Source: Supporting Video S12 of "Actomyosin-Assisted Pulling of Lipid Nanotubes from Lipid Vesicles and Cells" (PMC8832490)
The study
The authors coat a surface with heavy meromyosin, a myosin II fragment that moves actin filaments when ATP is present. They link the filaments to the outside of lipid vesicles or living cells through biotin and streptavidin, and test how the membrane responds to the motor activity.

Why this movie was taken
It belongs to the live imaging of Jurkat cells (human T-lymphocyte line, normally non-adherent), in which the authors compare the cell membrane with the cell's own actin. In these experiments cells carry biotinylated cholesterol so that external actin filaments can bind. Green is the membrane channel; the opening card names the lipid dye DOPE-Atto488. A companion movie (S13) is labelled SiR-actin, a stain for intracellular actin; this file seems to show only the membrane. Confocal fluorescence, one panel, after a title card. The printed clock reads 05:40 at the end, probably min:s. Scale bar 5 µm. Focal plane, frame interval and whether the external filaments were random or aligned are not stated for this movie.

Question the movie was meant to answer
Does the outline of the cell membrane change over time on the motor-coated surface, and if so where, when and how?

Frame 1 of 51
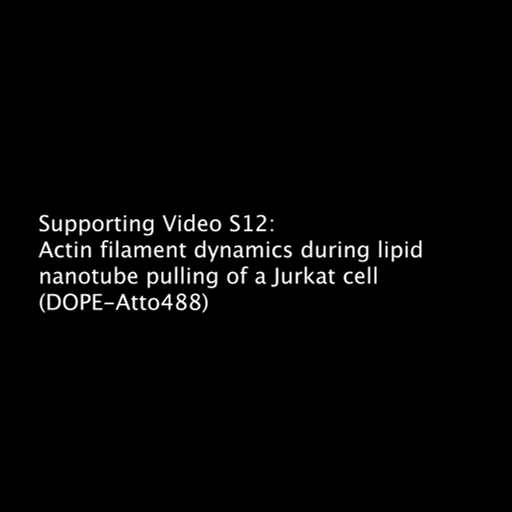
The system is a Jurkat T cell resting on a lawn of heavy meromyosin, with actin filaments attached to the outside of its plasma membrane. Myosin heads fixed to the surface hydrolyse ATP and propel those filaments. Each filament is held through streptavidin to biotinylated cholesterol. Streptavidin can reach only biotin exposed at the outer face, so motor force should enter the bilayer as a local, tangential pull on the outer leaflet.

The cell's own cortex should resist this pull. In T cells generally, a thin actomyosin shell is pinned to the membrane by ERM proteins, and microvilli and folds store spare membrane. From tether-pulling work in other systems, a sufficient point force can peel bilayer off the cortex and draw out a nanotube, fed by lipid flowing from the cell body; many weak motors sharing one filament could supply that force. Jurkat cells also make blebs and filopodia by themselves, so a protrusion alone would not prove external pulling.

The cell's state cannot be judged yet, because this frame is only the title card. It announces nanotube pulling and names DOPE-Atto488, a lipid dye that would report where membrane goes, not actin, despite the card's wording. Whether the outline starts smooth or already carries tubes remains to be seen.

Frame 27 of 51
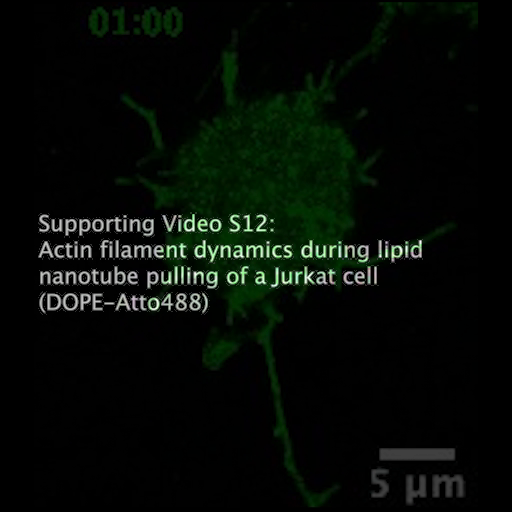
The Jurkat cell already has membrane drawn out all around its edge at 01:00, so pulling or spontaneous protrusion began before this first view and its onset cannot be timed. The lipid dye runs along thin processes on nearly every side of a body about 12 µm wide. The longest reaches roughly 12 µm and ends in a sharp hook, while another bends midway.

A free tube under tension should straighten between its ends, so these bends suggest that bound filaments pin the tube to the motor lawn at several points, or that its leading filament changed course. The spread of directions would fit randomly oriented motors. Filopodia or retraction fibres remain possible, especially for the short spikes.

A swollen lobe beside the long process and a thick, tapering stalk opposite it are too wide for simple nanotubes; they may be blebs or membrane carrying cytoplasm. The filled, grainy body suggests a plane near the adherent surface, or internalised dye. Growth itself is not yet shown.

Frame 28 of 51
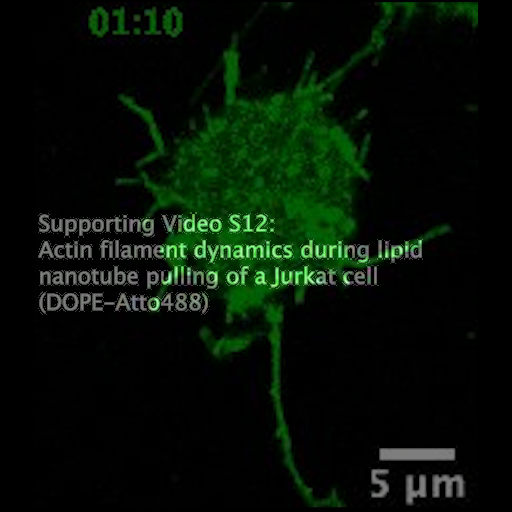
The cell's protrusions rearrange within about 10 s by the printed clock. The longest process loses the kink near its root and now leaves the body almost straight, while its outer part stays curved. Its hooked end has shifted onto the border of the field, so whether it lengthens cannot be measured. This would fit a tensed tube released from one attachment but still held farther out, with motors perhaps steering the filament near its tip.

The swollen lobe beside it becomes a narrower, bent arm. That favours deformable membrane being tugged or folded over a stable bleb, though movement out of the focal plane could look similar. Short spikes on the right flank also change orientation, whereas the kinked left process and upper stalk stay nearly in place, so mobility is local. Such swinging could also come from filopodia.

The thick upper stalk, about 1 µm wide, keeps its form and ends freely; a faint strand only passes near its tip. It is therefore steadier than expected of a growing bleb. A separate, thinner process along the upper edge is the one that reaches membrane at the field's border, possibly a neighbouring cell. The overall brightening reflects the title's fade, not lipid recruitment.

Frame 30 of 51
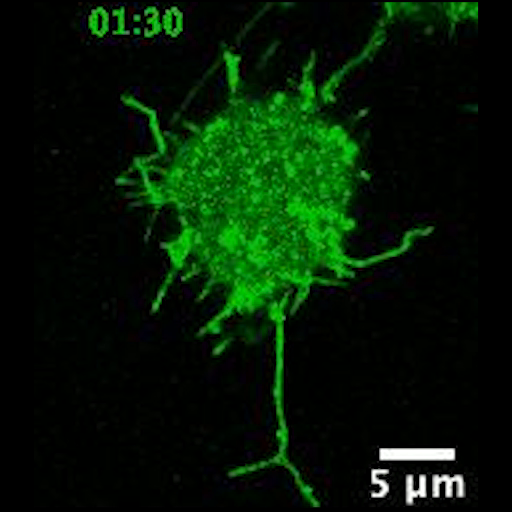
The Jurkat membrane now shows growth that looks pulled. A bud of about 0.6 µm on the side of the longest process at 01:20 becomes a branch of nearly 4 µm by 01:30, roughly 0.3 µm/s. That is several times the 0.05 µm/s measured for extending myosin-X filopodia (PMC5651867), and should be within reach of loaded surface myosin. A second filament bound to the wall of the process probably caught the motors and drew lipid sideways.

The parent process straightens between root and fork and shifts toward the new branch. The three arms meet at wide angles, as in lipid nanotube networks, where tensions balance at a junction; the outer arm leaves the field, so its anchor is unseen. This yielding does not make the stem an empty tube: the companion SiR-actin recording of this cell shows actin along the stem and a weaker signal along the new branch. In other cells, pulled tethers can contain F-actin and, like filopodia, bend and buckle (PMC8960877). The speed of branching is therefore better evidence for external pulling than the bending is.

Elsewhere the right-flank process buckles near its end and its tip draws back almost 2 µm, suggesting lost tension or re-routing. The bent arm beside the long process resolves into short spikes, arguing further against a stable bleb. The lower-left spikes were hidden by the title, so cannot be called new.

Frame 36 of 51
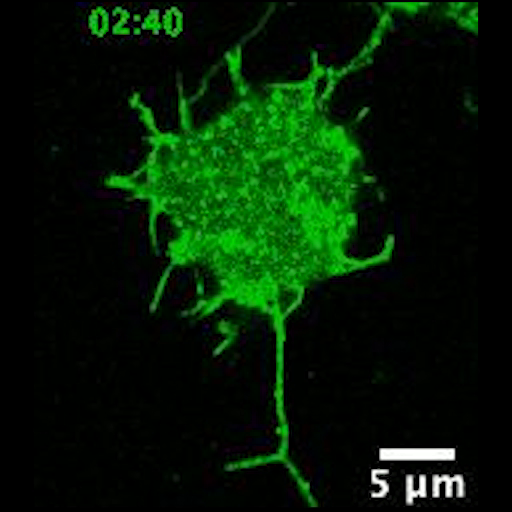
The pulled tubes now behave as a reversible balance between motor force and membrane tension. The side branch on the longest process grows on to about 6 µm by 02:10, then draws back to under 4 µm, losing roughly 2 µm between 02:20 and 02:30. Its filament probably lost motors or its lipid link, letting tension return the lipid. The parent stem and fork barely move, so they are probably pinned. The right-flank process also straightens, shortens by 2–3 µm and finally ends in an upturned hook, consistent with release and recapture.

Meanwhile the body spreads about 1 µm on the side crowded with short spikes, and membrane fills the gaps between them. Spikes between the right-flank process and the long stem fold into a smooth edge, leaving concave arcs between anchored points. Such arcs suggest a tensed membrane held at its corners. The cell's own actin-driven spreading could produce this too, and a small focal shift could contribute; membrane dye alone cannot separate them.

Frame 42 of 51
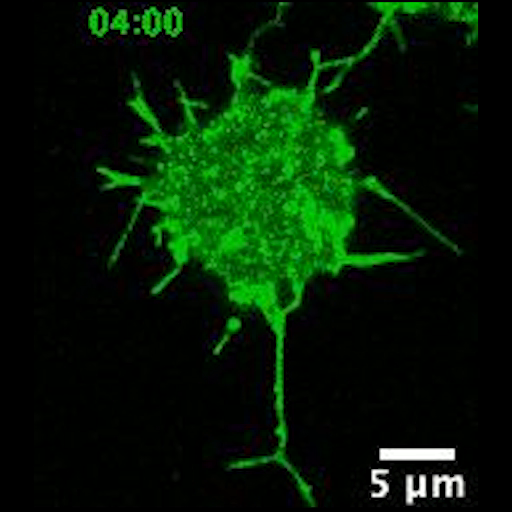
The Jurkat cell is still being pulled into fresh tubes, in quick bursts. On the right flank, a faint stub of about 3 µm at 03:30 becomes a nearly straight process of 6–7 µm by 03:40, roughly 0.3–0.4 µm/s, then gains only about 1 µm by 04:00. A filament gliding freely and then stalling as load rises or it loses motors would fit. On the left, a new process of 5–6 µm is bowed at 03:40 and straight by 04:00, as expected of a tube drawn taut.

The companion SiR-actin recording shows no actin ridge along the right-flank tube, although it shows one in the long stem and in the older, formerly hooked process beside it. A tube that outruns filopodia and lacks detectable actin along its length is best read as drawn-out bilayer; its pulling filament may be too short or faint to see. The left tube shows none either, less certainly against the cell's glow. The older process straightens and reaches about 2 µm farther out, supporting recapture. The forked end stays pinned while its stem's root kinks and straightens.

Beneath the cell, membrane gathers into a bead of about 1 µm with a tail, while a nearby strand loses its visible link and disappears. Tubes may be breaking and their lipid rounding up, although out-of-focus connections remain possible. The spread left edge holds until 03:40 and begins to draw back at 04:00, so that spreading was reversible.

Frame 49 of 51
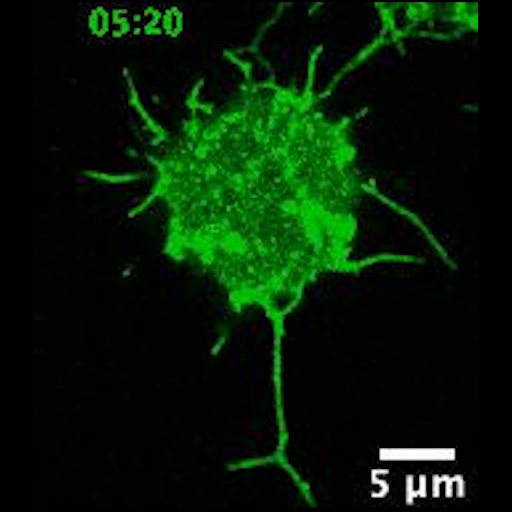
The Jurkat cell goes on pulling tubes outward before it loses several of them. On the right flank, the main tube lengthens from about 7 µm at 04:20 to 9 µm at 04:30 and nearly 11 µm at 04:40, where it meets the border of the field, then is back near 9 µm by 05:00. Its side branch, almost 4 µm at 04:20, curls and shrinks meanwhile and is almost gone by 05:20. Lipid may flow from the losing arm into the winning one, though the body can supply it too.

On the left, the 5 µm tube bends into an elbow and sends out a sideways arm of about 4 µm by 04:40. The companion SiR-actin recording shows a bright rod about 5 µm long outside the body, ending beside this tube at 04:30; at 04:40 it has swung to lie along the new arm. An external filament or bundle steering the tube would explain this. By 05:00 the rod is gone, the arm is a detached fragment and the stump is about 2–3 µm, so the tube probably snapped, unless the link left focus.

The long stem bows briefly and its branch tip folds, then splits at 05:00 before straightening by 05:10; the junction stays put. The upper spike's link to the process from the neighbouring cell is lost by 04:40, and that process then runs nearly straight. The left fork becomes one longer process. The body's left edge draws in while membrane gathers into a brighter band at the lower left. The bead beneath loses its round form by 05:10, so it was not a stable end state; focal drift is possible.

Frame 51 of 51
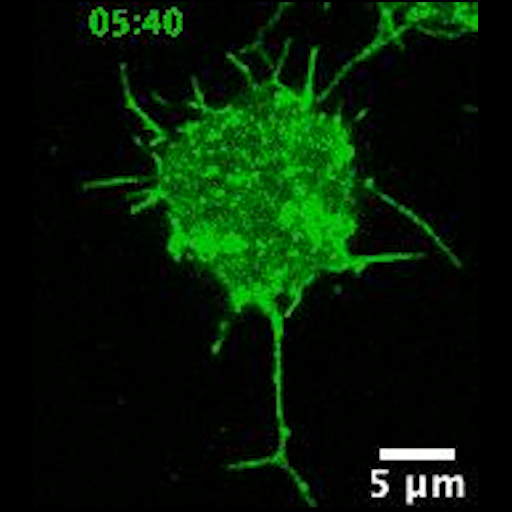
The cell is still remodelling its membrane tubes at the last view, with both losses and new growth. By 05:30 the slender bridge between the body and the root of the long stem has parted from the stem, leaving a straight spur. The stem and its fork barely move, so that bridge carried little of their load; a shift out of focus is less likely but possible.

At the upper edge, a stub of about 1 µm, touching a faint strand at 05:30, becomes a spike of about 3 µm by 05:40, roughly 0.2 µm/s, while a spike of about 2 µm nearby lasts only one view. Both fit brief filament capture, but filopodia could do this too. The bowed left and right-flank processes straighten with little change in length, as tensed tubes would.

Overall, the outline changes mainly through local, reversible processes around a comparatively stable body. That supports external pulling, though membrane dye alone cannot exclude internal actin in every process; the long stem and the older right-flank process still carry SiR-actin signal in the companion recording.

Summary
Heavy meromyosin uses ATP to move actin filaments tethered to the Jurkat cell's outer leaflet, so motor force should draw bilayer into tubes against membrane tension and cortical attachment. The dye here reports only membrane; the companion SiR-actin recording shows the same cell at the same clock times.

Processes already surround the cell at 01:00. Between 01:20 and 01:30 the longest one gains a branch at roughly 0.3 µm/s, forming a three-way junction. That branch reaches over 6 µm by 02:10, then loses about 2 µm by 02:30, as expected if motors or links let go. The body spreads by about 1 µm on its left until 03:40 and then draws back. A right-flank tube shoots out around 03:40, reaches nearly 11 µm at 04:40 and is near 9 µm by 05:00. On the left, a 5 µm tube is bent into an elbow at 04:40 and then probably snaps. Side branches and bridges are lost up to 05:30, yet a new spike grows at 05:40. The fork's junction holds nearly still from 01:30 onward, although its stem bows and its branch tip folds, so pulling and tension are balanced there or the filaments are stuck.

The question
Yes, the outline changes from 01:00 to 05:40, mainly through thin processes around most of the edge, while the body stays comparatively stable, its area varying by about 10%. Processes extend in bursts of 0.2–0.4 µm/s, branch, bend, straighten, break and retract; only a few anchors persist. Frames 28–36 show the fork forming and its branch partly retracting, 36–42 the right-flank extension, 42–49 its further growth and the left tube's break, and 49–51 losses with renewed growth.

The movie answers where and when clearly for the recorded period, but not the onset. How is answered only partly. Speed, branching and straightening favour external pulling. So does the companion recording: the fast right-flank tube lacks detectable SiR-actin, and an actin rod outside the body lies along the left tube's new arm at 04:40. But the long stem and older processes carry actin, and SiR-actin cannot say whether it lies inside or outside, so some may be filopodia or tubes filled later. Companion still projections of cells without biotinylated cholesterol show compact bodies with only short protrusions, which supports a need for the link, though each has one main cell and no time course. This movie contains no motor-free control.

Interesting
1. A bead about 2 µm before the fork, and another on the outer arm, are present by 01:20, before the branch grows. The first moves about 1 µm toward the fork by 05:30, is back by 05:40, and never merges. In other cells, tension-driven bulges form mainly at junctions and migrate into them (PMC11900186), so these are more likely filament clusters or trapped membrane. Confidence is moderate. Label the external filaments, then cut one arm with a laser.

2. The strand beneath the cell keeps its far end nearly fixed from 01:20 to 05:40, while its near end rounds up and later fades. It carries SiR-actin signal, so the cell may be leaving behind a severed, anchored process with actin in or on it. Confidence is low to moderate, because a link may lie out of focus. Take z-stacks and bleach the strand: recovery would reveal continuity with the cell.

3. The actin rod touches the left tube at 04:30, lies along its new arm at 04:40 and is gone by 05:00, when the arm is only a fragment. One gliding filament or bundle may have pulled and broken the tube. Confidence is moderate, because it is a single event seen in two views. Image labelled filaments and membrane at one frame per second, with and without ATP.

